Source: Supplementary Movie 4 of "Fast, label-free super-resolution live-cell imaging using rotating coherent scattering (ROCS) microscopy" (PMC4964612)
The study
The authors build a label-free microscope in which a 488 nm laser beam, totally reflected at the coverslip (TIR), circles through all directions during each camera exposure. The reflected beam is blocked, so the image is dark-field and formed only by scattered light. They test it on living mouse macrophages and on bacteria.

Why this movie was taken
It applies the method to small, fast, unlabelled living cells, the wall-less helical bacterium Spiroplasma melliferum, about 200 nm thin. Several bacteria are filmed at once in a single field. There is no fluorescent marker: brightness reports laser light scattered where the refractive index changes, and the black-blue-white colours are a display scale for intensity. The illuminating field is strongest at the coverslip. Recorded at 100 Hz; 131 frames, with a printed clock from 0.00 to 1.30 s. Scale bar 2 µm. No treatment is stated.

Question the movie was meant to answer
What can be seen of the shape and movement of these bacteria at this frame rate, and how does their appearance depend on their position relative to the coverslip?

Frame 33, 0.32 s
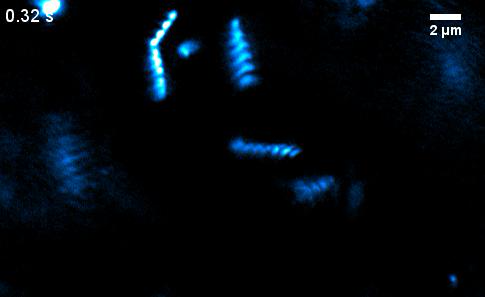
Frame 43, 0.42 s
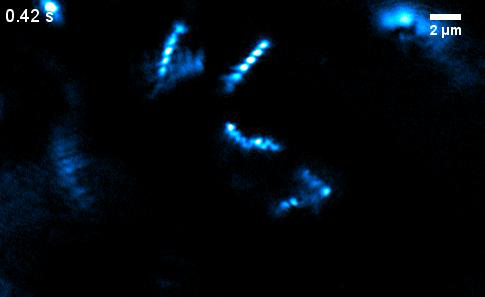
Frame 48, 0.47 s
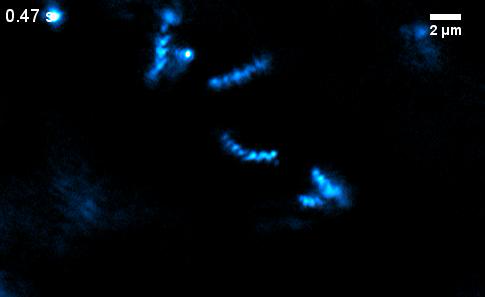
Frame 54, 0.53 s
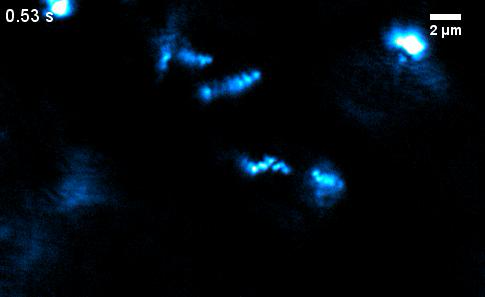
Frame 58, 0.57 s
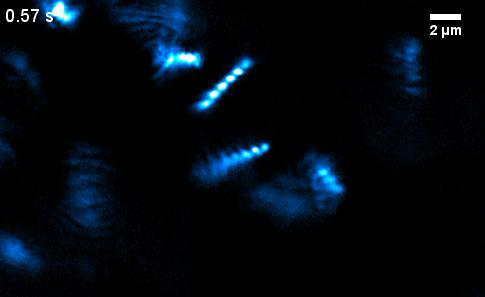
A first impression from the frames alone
Opposite slant of the turns on the two sides of a kink, then two opposite corners at once. Frames: the straight helix gains a corner near its left end by 0.37 s. My notes record turns slanting oppositely in the two straight arms in the kinked frames examined, with two opposite corners by 0.43 s. Established: spiroplasma kinks are described as boundaries between left- and right-handed helix, travelling in pairs. Inference: because the evanescent field favours the lower face of each turn, slant may report handedness without a label. If so, a 200 nm cell's handedness switch can be read at 100 Hz. The short arm holds only about three turns, and tilt can change the slant.

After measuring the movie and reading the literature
Coil slant is not a safe handedness readout
In one kinked corkscrew bacterium the bright coils lean opposite ways on the two sides of a bend for three frames, but in this movie the lean also reverses in a straight cell as it turns in the picture, so it cannot be taken as a left- or right-handed helix.

Spiroplasma swims by sending kinks along its helical body; published work describes a kink as the boundary between left- and right-handed stretches, the second kink restoring what the first switched. The first reader saw turns leaning oppositely on the two sides of a kink and proposed that lean reports handedness without a label.

No cell here has a known handedness and the blur of this movie cannot be measured cleanly, so the proposal cannot be tested directly. What can be tested is whether lean changes without a kink, and whether it always reverses across one.

The picture is partly as described. In the central cell the lean is opposite in 3 of 3 single-corner frames (38-40), and two opposite corners appear in frames 43-44. In frame 44 both outer arms lean alike. A second kinked cell, at top left, has the same lean in both arms in 3 of 3 frames.

Across 115 images of straight cells, from about six tracks, lean varies with direction in the image (R2 0.61). With each track left out in turn the rule gets 83 of 92 signs, and it predicts 10 of 11 arms of the kinked central cell. The clearest case is one top cell, which turns by about 70 degrees in frames 9-19 with no visible kink while its lean passes from +0.76 through zero to -0.73, both halves together. This meets the reader's own refutation condition, in one cell.

Some results go the other way. The left cell keeps one lean in 10 of 10 images, where direction predicts 6; untracked fragments are predicted at chance (12 of 23); and the top cell in frames 31-34 is far more negative than predicted. Cell width and small particles do not confirm an elongated blur. An ideal, shallow-field simulation does give a handed lean that mild blur or tilt does not reverse. With deeper illumination, however, a single-handed helix reverses its lean with direction under an elongated blur, or with a change of focus even under a round one.

I therefore hold, at about 55%, that direction and focus set the reversal in frames 38-40. The optical cause is inferred, not shown. Real handedness remains possible (about 35%), especially since direction and helicity are linked in these cells. Label-free helicity reading in Spiroplasma already exists, and the source paper's Fig. 5c already shows two-corner shapes. The remaining lesson is a caution about reading lean in this kind of image.

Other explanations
A. Real handedness difference across the kink (about 35%). For: in ideal simulated images slant is handed at every direction (about -0.8/+0.8); the sequence L minus (38-40), plus (44), with equal outer arms in 44, is what a helicity-restoring kink pair predicts; adding a free sign per epoch to orientation raises R2 from 0.75 to 0.82; the left cell keeps one sign in 10 of 10 images against the orientation curve; orientation and helicity are biologically linked (PMC6244147). Against: arm angle alone predicts the same sequence; second kinked cell has equal signs in 3 of 3 frames (-0.58/-0.17, -0.24/-0.07, -0.68/-0.21); straight-cell flip in the top cell; zero pooled intercept.
B. Tilt of a single-handed helix alone (about 5%). With a round spot at fixed focus, tilts to 35 degrees do not change the sign. Focus change can, and is counted with the best explanation because it too breaks the readout.
C. Noise or too few turns (about 5%): unlikely for 38-40 (three frames agree), likely for 45-46.

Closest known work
Nearest: PMC6244147 (opened, passages): Spiroplasma by label-free dark-field at 10 fps; helicity R/L judged from intensity along the body; first kink switches helicity, second restores it; orientation plateaus about 45 degrees apart go with helicity. Left as new: only the 100 Hz TIR-ROCS setting, and the caution that slant there depends on image direction.
PMC9710875 (opened, passages): straightened video frames coloured by handedness over time, in a synthetic cell with Spiroplasma proteins. Same readout idea; different microscope and cell.
PMC8432965 (opened, passages): review; kink as boundary of left and right helix.
PMC5289999 (opened, passages): kink pairs; original form a right-handed helix.
PMC8975811 (opened, passages): later 100 Hz ROCS; word search found no Spiroplasma and no anisotropy discussion.
Shaevitz 2005 and Wada & Netz: seen as citations only.

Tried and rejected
Phase slope as a second slant measure: agrees in sign with J in 97 of 115 images. Even/odd frame split, in case each frame held half a scan: same sinusoid in both. Half-scan simulation: modulates but does not flip J. Small-particle shape and power spectrum as direct tests of an uneven spot: inconclusive; spectrum direction is about 6 degrees at low and -30 at higher frequency and mixes in cell directions. Cell width: no orientation effect. Axial modulation does depend on direction (R2 0.40). Frames 45-46 and lower cell in frame 88: too weak to read. Movie 5 left cell: weak, sign mixed. Measure validated: zero for achiral round-spot synthetics, correct sign for ideal handed helices.

